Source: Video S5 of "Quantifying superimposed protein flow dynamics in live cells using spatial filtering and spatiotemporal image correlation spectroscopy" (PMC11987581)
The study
The authors develop ways to measure protein flows that overlap in the same live-cell recording. They run STICS, which computes local velocity vectors from correlated intensity fluctuations, on original, Gaussian-filtered or heterogeneity-map image series.

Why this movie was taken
It shows STICS on the original, unfiltered images. The cells are hTERT-immortalised human umbilical vein endothelial cells stably expressing mRuby3-MYL9 (greyscale), a myosin regulatory light chain reporting nonmuscle myosin II, both diffuse and in puncta along actomyosin bundles. Widefield, 60x, one frame per 15 s. A title card (original image, ROI 32 px, about 6.86 µm) precedes a single panel. Arrows are STICS vectors, each from 5 frames (1 min 15 s); their colour probably encodes speed, but no key is visible. Labels K, F and T appear to give window number, frames used and time. Scale bar 5 µm; reference arrow 0.1 µm/min.

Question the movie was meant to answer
What directions and speeds of myosin flow does STICS report on unfiltered images, and how do they vary across the cell and over time?

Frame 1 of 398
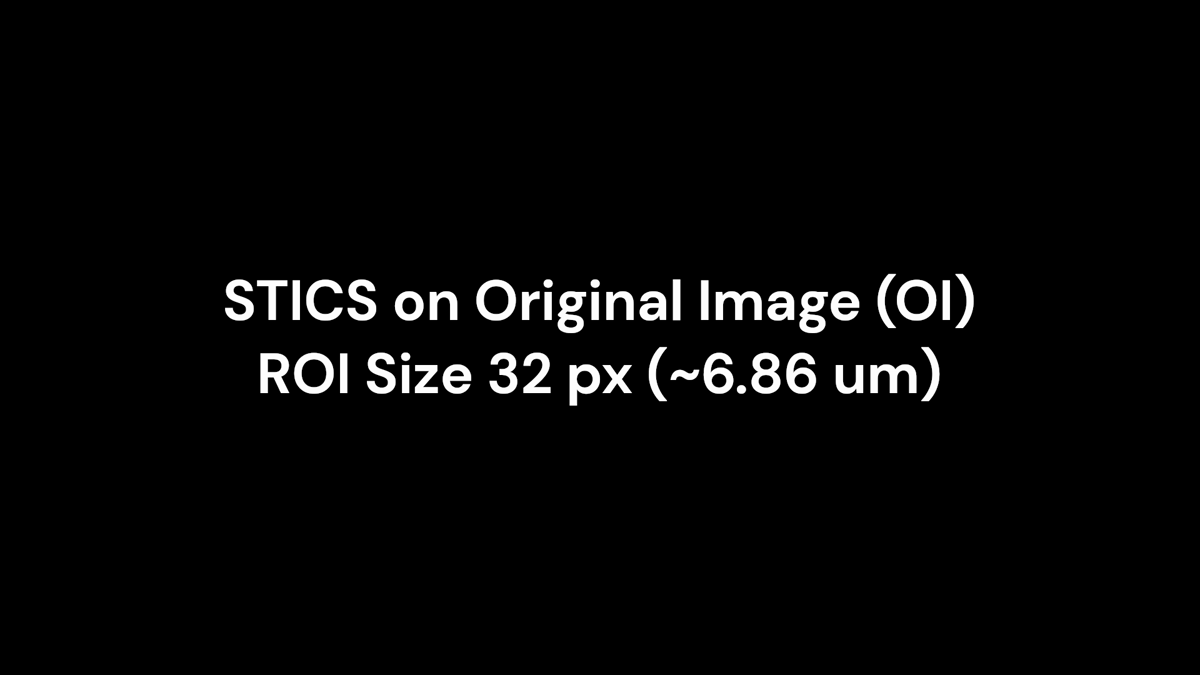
The system is the contractile cytoskeleton of human endothelial cells, followed through mRuby3-MYL9, the regulatory light chain of nonmuscle myosin II. In cells generally, phosphorylation of this light chain by kinases such as MLCK and ROCK promotes assembly of myosin into bipolar filaments about 0.3 µm long. These filaments pull antiparallel actin filaments past one another, tensing stress fibres anchored at focal adhesions, and in many spread cells myosin that assembles near the edge is carried inward with retrograde actin flow. Endothelial cells use this tension to hold their shape, migrate and regulate their junctions.

MYL9 here exists as a diffuse pool and as puncta along bundles, probably filaments or stacks of filaments, and the two may move differently. STICS on unfiltered images reads both together: each vector summarises a region of about 6.86 µm, wide enough to span several bundles, so opposing flows could partly cancel, and nearly static bundles or slow changes in diffuse signal could pull the estimate toward low speeds. A vector also cannot by itself separate sliding of myosin from its assembly and disassembly or from movement of the whole cell.

No cell is visible yet; this frame is only the title card, so the state of the myosin network and its flow remain unknown.

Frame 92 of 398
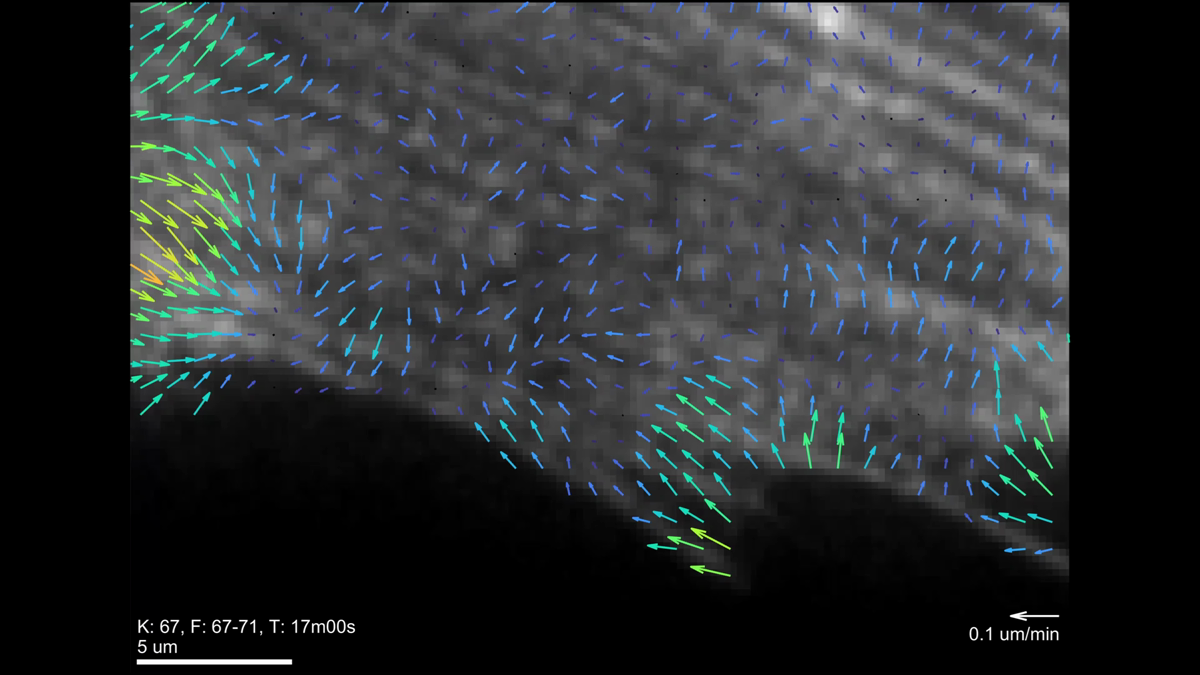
The cell's myosin network is moving slowly and unevenly, with flow organised near the free margin and weak over much of the interior. At 17 min, MYL9 marks oblique parallel bundles deep in the cell and a scalloped edge with a pointed process between two concave arcs. Such arcs usually form where contractile tension pulls the margin inward between adhesions, so the process is probably anchored.

Vectors along much of the margin near the process point into the cell, consistent with retrograde actomyosin flow, though slight edge retraction would give the same reading. Near the bundles, short vectors run largely across their long axes and away from the margin, suggesting sideways drift more than sliding along them.

The fastest flow, roughly 0.1 µm/min, runs obliquely through the cell at one side and slows at a MYL9-rich patch beside the concave edge. Opposing vectors meet there, so myosin may be gathering. Over one 75 s window this is only about 0.1 µm, less than a pixel, so weak interior directions deserve caution.

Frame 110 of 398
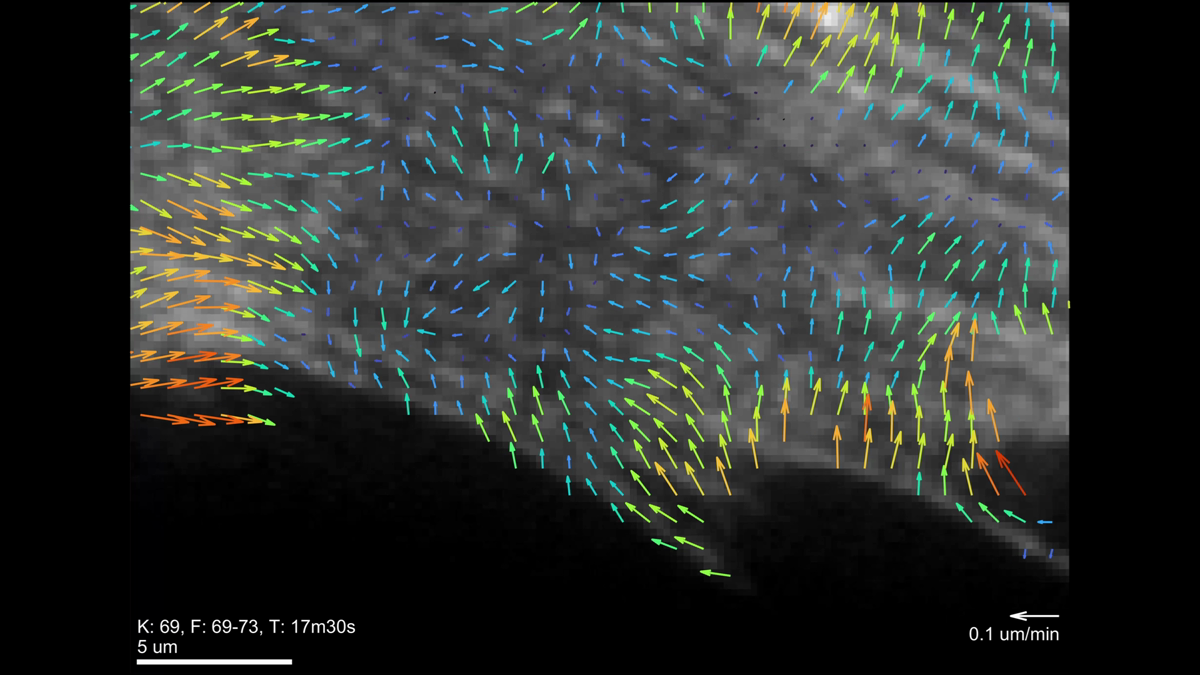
Inward myosin movement strengthens along the free margin within 30 s, which could mean a brief rise in contractility or less resistance from adhesions. Vectors at the concave edge beside the process lengthen to about 0.1 µm/min and point into the cell, and flow across the oblique bundles also strengthens, especially near the bright MYL9 focus. The bundles and scalloped edge keep their shape, so this looks like slow transport of an existing network.

At the cell's far side, oblique flow peaks at 17 min 15 s, then turns more parallel to the margin. It now crosses the MYL9-rich patch and slows beyond it; the patch has brightened by about 6% since 17 min while the interior rose only 1-2%, which weakly supports my suggestion that myosin gathers there, though recruitment from the diffuse pool would look the same.

Successive windows share four of five images, so one small displacement or drift could exaggerate the speed-up. Drift alone would not explain the differing directions. Vectors outside the cell reflect analysis regions overlapping its edge.

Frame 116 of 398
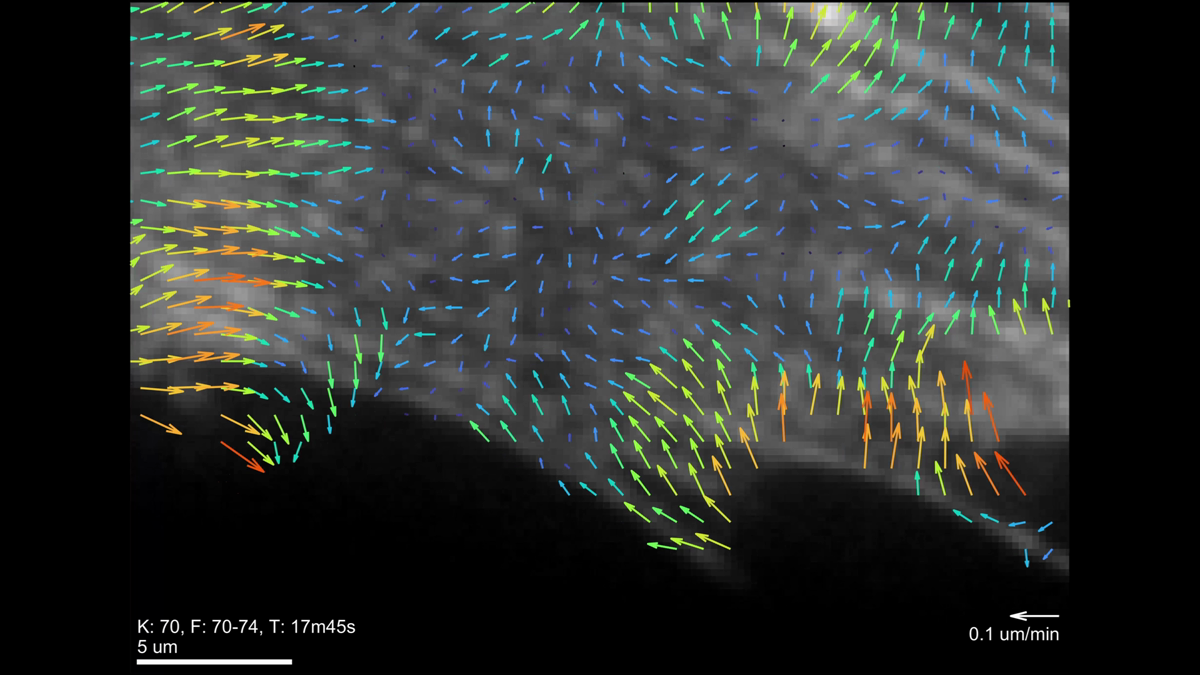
The two sides of the free margin now behave differently: myosin keeps moving inward along the concave edge beside the process, while beyond the MYL9-rich patch the flow turns outward and the cell begins to extend a faint, MYL9-poor sheet. Vectors still run through the patch parallel to the margin at about 0.1 µm/min and slow past it. There they meet weak opposing flow from the interior, and a group at the margin that was weak and mixed in direction now points outward at roughly 0.06 µm/min.

The MYL9-dense outline stays within about 0.1 µm beside the patch, but dim signal outside it reaches 0.5-0.9 µm further than at 17 min. In other cells, lamellipodia extend by actin assembly ahead of the myosin II-containing lamella (PMC2535565), so slight protrusion is a good candidate; meeting flows that deflect myosin toward the edge remain a guess. The arrows would then follow MYL9 entering the sheet rather than measure how fast the edge moves.

The inward flow persists at about 0.1 µm/min, while movement near the bright focus by the bundles eases slightly. With four shared images, that persistence is only weak evidence for sustained contraction.

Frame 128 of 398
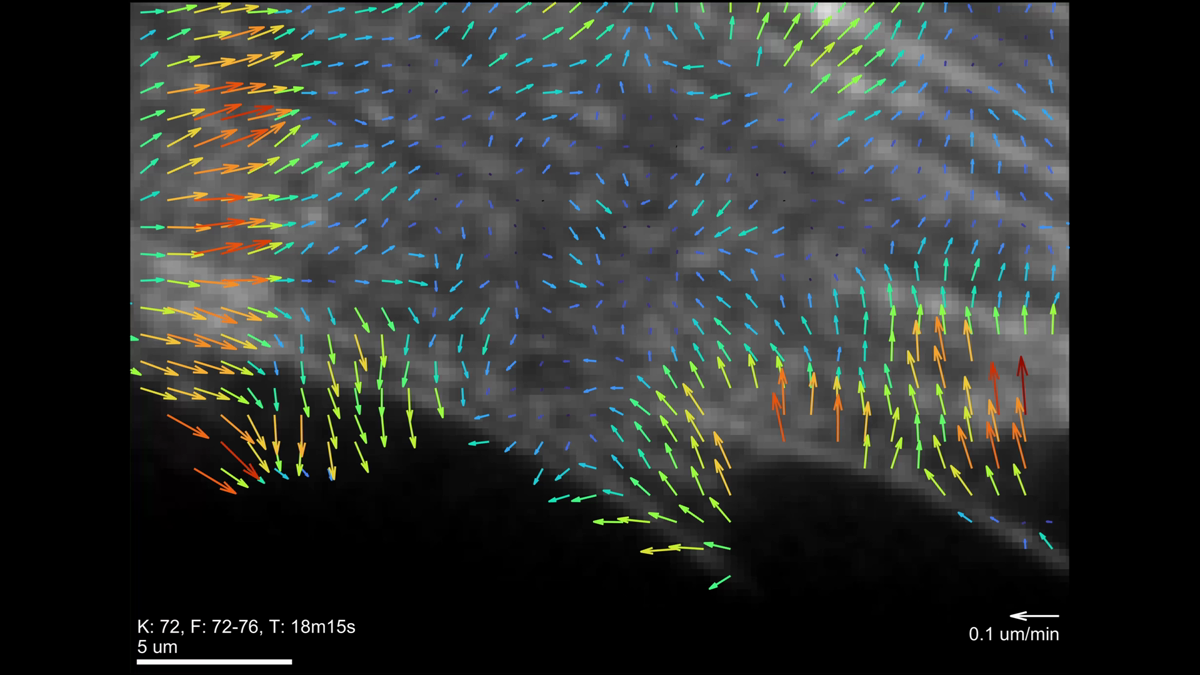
The outward myosin movement beyond the MYL9-rich patch now spreads along the margin toward the process and quickens from about 0.06 to 0.07-0.08 µm/min, while the faint sheet outside the patch grows to about 1 µm beyond its 17 min position. Flow arriving through the patch increasingly splits: deeper vectors turn into the cell, while those near the edge bend outward. Much of the opposing interior flow has faded, which weakens my idea that colliding streams deflect myosin to the edge. Local protrusion of a MYL9-poor sheet is now more likely, with cortical relaxation or MYL9 entering the sheet as possible contributors. The MYL9-dense margin behind it has shifted by less than about 0.2 µm, so the arrows lag far behind the advance of the sheet.

The concave edge beyond the process keeps drawing myosin inward, locally just above 0.1 µm/min, and its margin next to the process has withdrawn about 0.3 µm since 17 min, so contraction there probably continues while the other side extends. Between these regions, a short stretch of margin turns from inward to sideways or outward. This window shares three of five images with the 17 min 45 s window, so the trend is only partly independent.

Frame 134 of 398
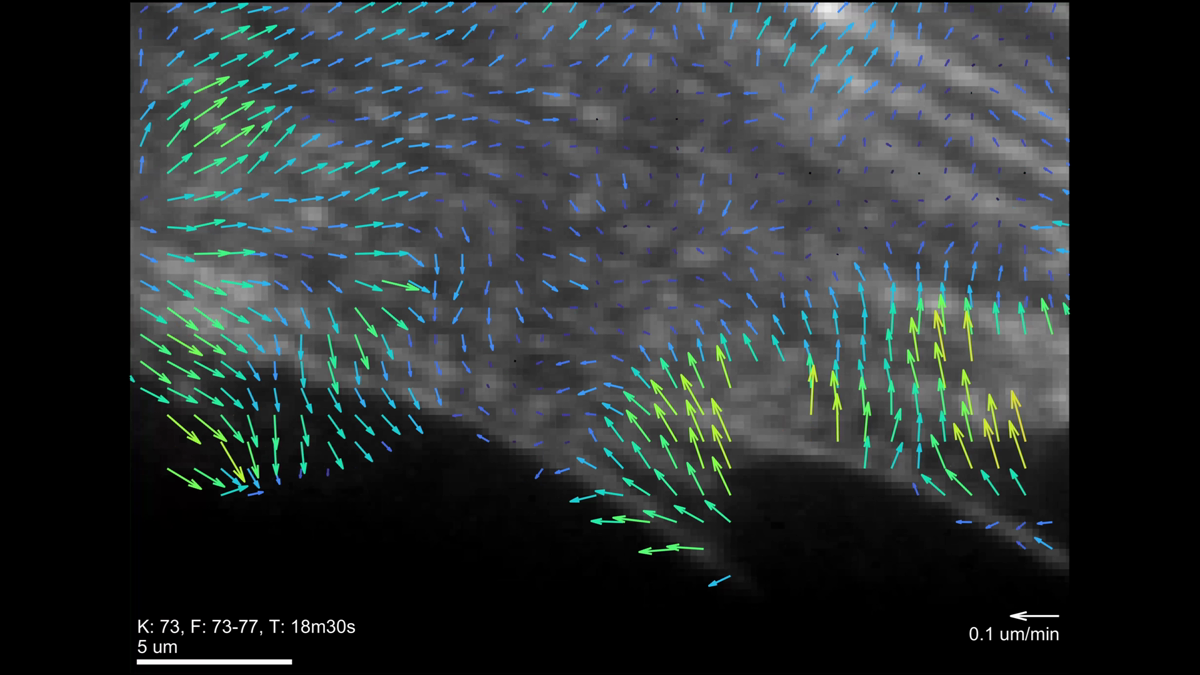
Myosin flow eases on the patch side, yet the faint sheet there keeps extending, so the change in the arrows does not mean protrusion has stopped. Vectors outside and within the patch drop only about a tenth, to roughly 0.06 µm/min, and tilt more toward the margin; those along the margin toward the process weaken further and nearly vanish in places. The sheet meanwhile reaches 1.1-1.5 µm beyond its 17 min position. At the extreme far side the MYL9-dense boundary steps inward by about 0.7 µm, so myosin-rich cortex withdraws next to the place where the MYL9-poor sheet extends.

Movement near the bright focus by the bundles also weakens by about a fifth. Beside the process, inward flow rises to about 0.07-0.08 µm/min and along the concave edge it holds, so contraction, if that drives it, probably persists. Average speed over the cell is unchanged; the impression of general slowing comes mostly from a speed colour scale that differs between windows.

Only one of five images has changed, so the local easing could reflect that image altering the correlation.

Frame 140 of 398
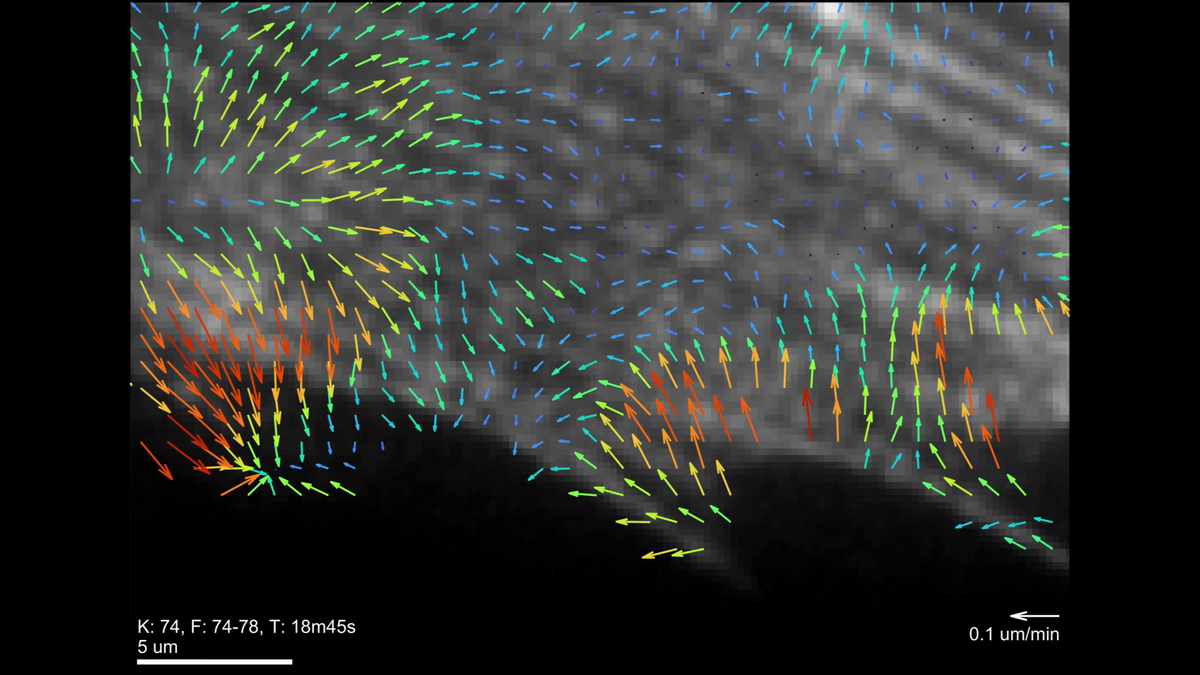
Outward myosin movement at and beyond the MYL9-rich patch strengthens within 15 s, reaching about 0.1 µm/min from 0.06, while the faint sheet in front of it has advanced 1.4-1.9 µm since 17 min. The flow again extends along the margin toward the process. Just interior to the patch, flow now parts: one stream heads deeper into the cell, the other toward the edge. Cell-edge protrusion with MYL9 entering the new sheet, while deeper actomyosin pulls inward, could split the flow this way, but loss of MYL9 from the patch could also mimic it: the patch has dimmed by nearly a tenth since 17 min 45 s.

Inward flow persists beside the process and along the concave edge, whose margin continues to withdraw slowly, and the bundle region stays comparatively slow. Opposing flows argue against uniform drift, but one replaced image could cause the surge. The colour code suggests a larger speed-up at the concave edge than arrow length does, so absolute speeds are uncertain.

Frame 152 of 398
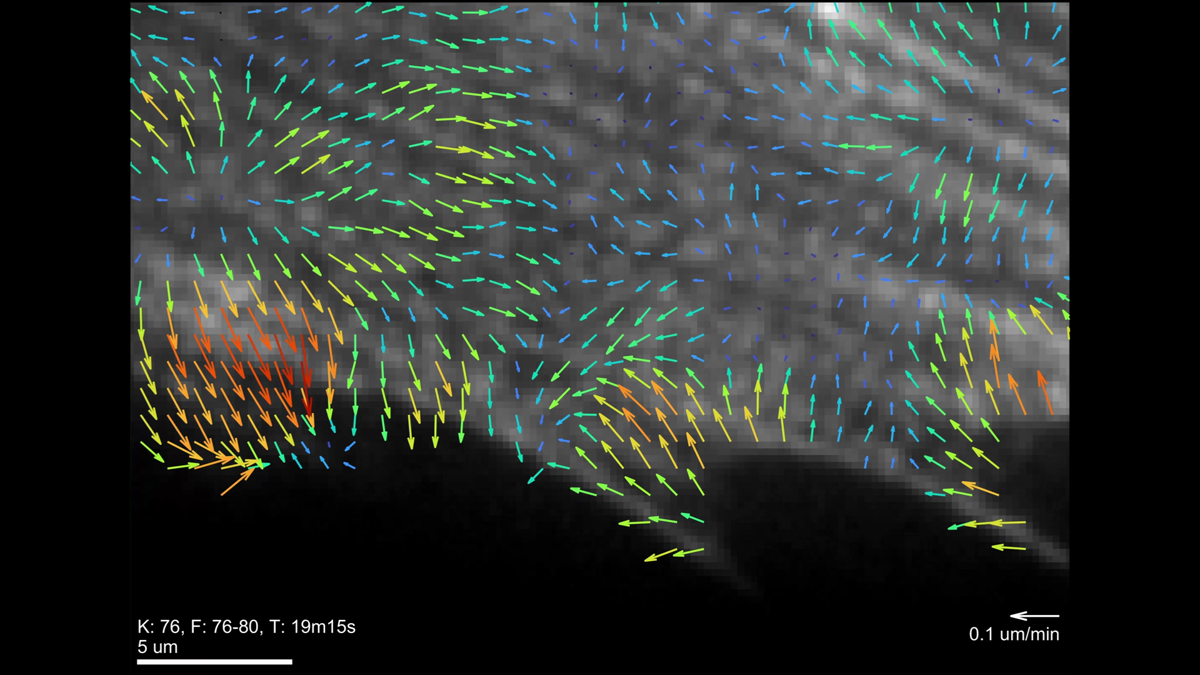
The margin's outward movement now accompanies a sustained protrusion. Flow stays near 0.1 µm/min at the MYL9-rich patch, easing slightly after 19 min, and extends toward the process, where vectors rise from about 0.04 to 0.07 µm/min. The faint sheet beyond the patch now reaches about 2 µm past its 17 min position, an advance near 1 µm/min, roughly ten times what the arrows report. Its MYL9 signal is well below that of the cell body, as expected if it is a thin sheet ahead of the myosin-rich cortex.

Inward flow becomes patchier. It continues beside the process and at the far end of the concave arc, but the stretch between falls from 0.06-0.1 to about 0.04 µm/min. The arc's margin next to the process has withdrawn about 0.5 µm since 17 min and its middle only 0.3 µm or less, so contraction is probably not uniform along the arc.

The bundles no longer drift together. Near the bright focus, vectors turn partly along the bundle axes, toward the focus, while farther along they reverse toward the margin. Myosin sliding or unequal tension could do this, but the bundles themselves, displaced about 0.3 µm away from the margin since 17 min, do not move back, so such small reversals are uncertain.

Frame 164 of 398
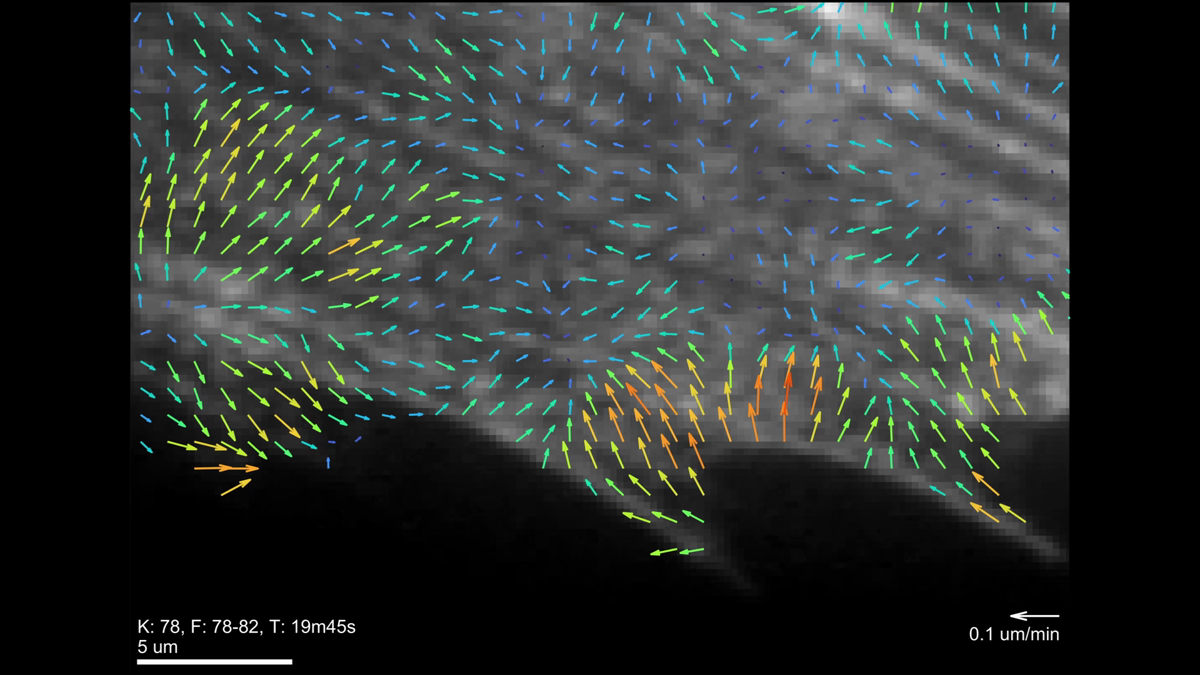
Inward myosin movement now dominates the free margin, after lagging for one window. At 19 min 30 s, outward flow at the MYL9-rich patch was still about 0.1 µm/min while inward flow near the process and along the concave arc eased. Within the next 15 s the patch flow falls to roughly 0.05-0.06 and the stretch toward the process turns sideways or inward. The arc recovers to about 0.08-0.09, so its weakening was transient. The faint sheet outside the patch stops advancing at about 2 µm, which fits the fading of outward flow.

Just interior to the patch, vectors now run away from the margin, so the split in flow has moved closer to the edge. At the extreme far side, the MYL9-dense boundary has withdrawn by about 1.5 µm since 17 min and the patch has lost about a fifth of its peak brightness. Renewed cortical contraction could explain the inward flow, but loss of myosin from the outer side of the patch would shift its centre inward too. Vectors deepest in the cell turn toward the margin instead, which argues against uniform drift.

The bundles stay in place and their opposing vectors largely fade, so the reversal I noted was probably not sustained sliding.

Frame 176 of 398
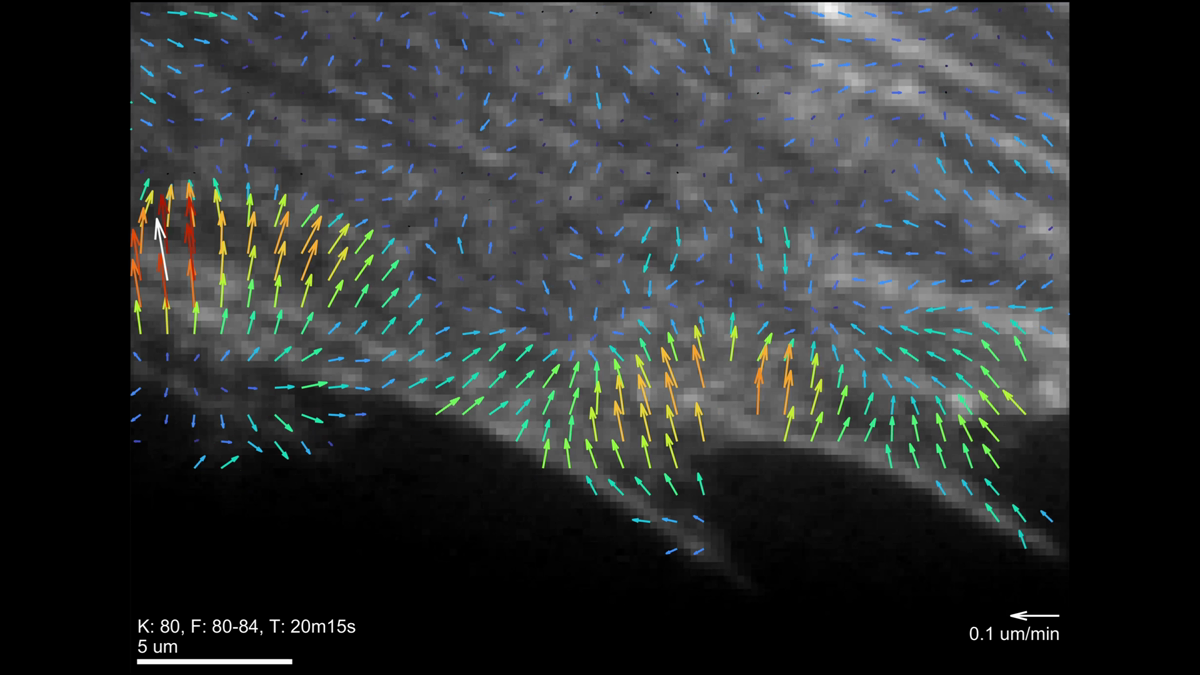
Inward myosin flow now reaches the MYL9-rich patch and is largely confined to the cell's rim. Over 30 s, vectors through and just behind the patch swing from oblique to nearly perpendicular to the edge and rise from about 0.06-0.08 to 0.1-0.13 µm/min, while outward flow outside the patch mostly collapses. Beside the process and along the concave arc, inward flow peaks at 20 min, then eases, so the rim does not act as one unit.

Deeper in the cell, including around the bundles, movement fades to near zero. This weakens the image-shift explanation, because a shift would carry the bundles too. Local cortical contraction against a stiffer, anchored interior is probable. The MYL9-dense boundary at the extreme far side has withdrawn about 1.9 µm since 17 min, most of it after 18 min 15 s, so part of this flow is real retreat of the myosin-rich cortex. The patch is now about a quarter dimmer than at its peak, which argues against compression and suggests that its myosin disperses or disassembles. The faint sheet outside stays extended with little change in brightness. The two windows share three of five images.

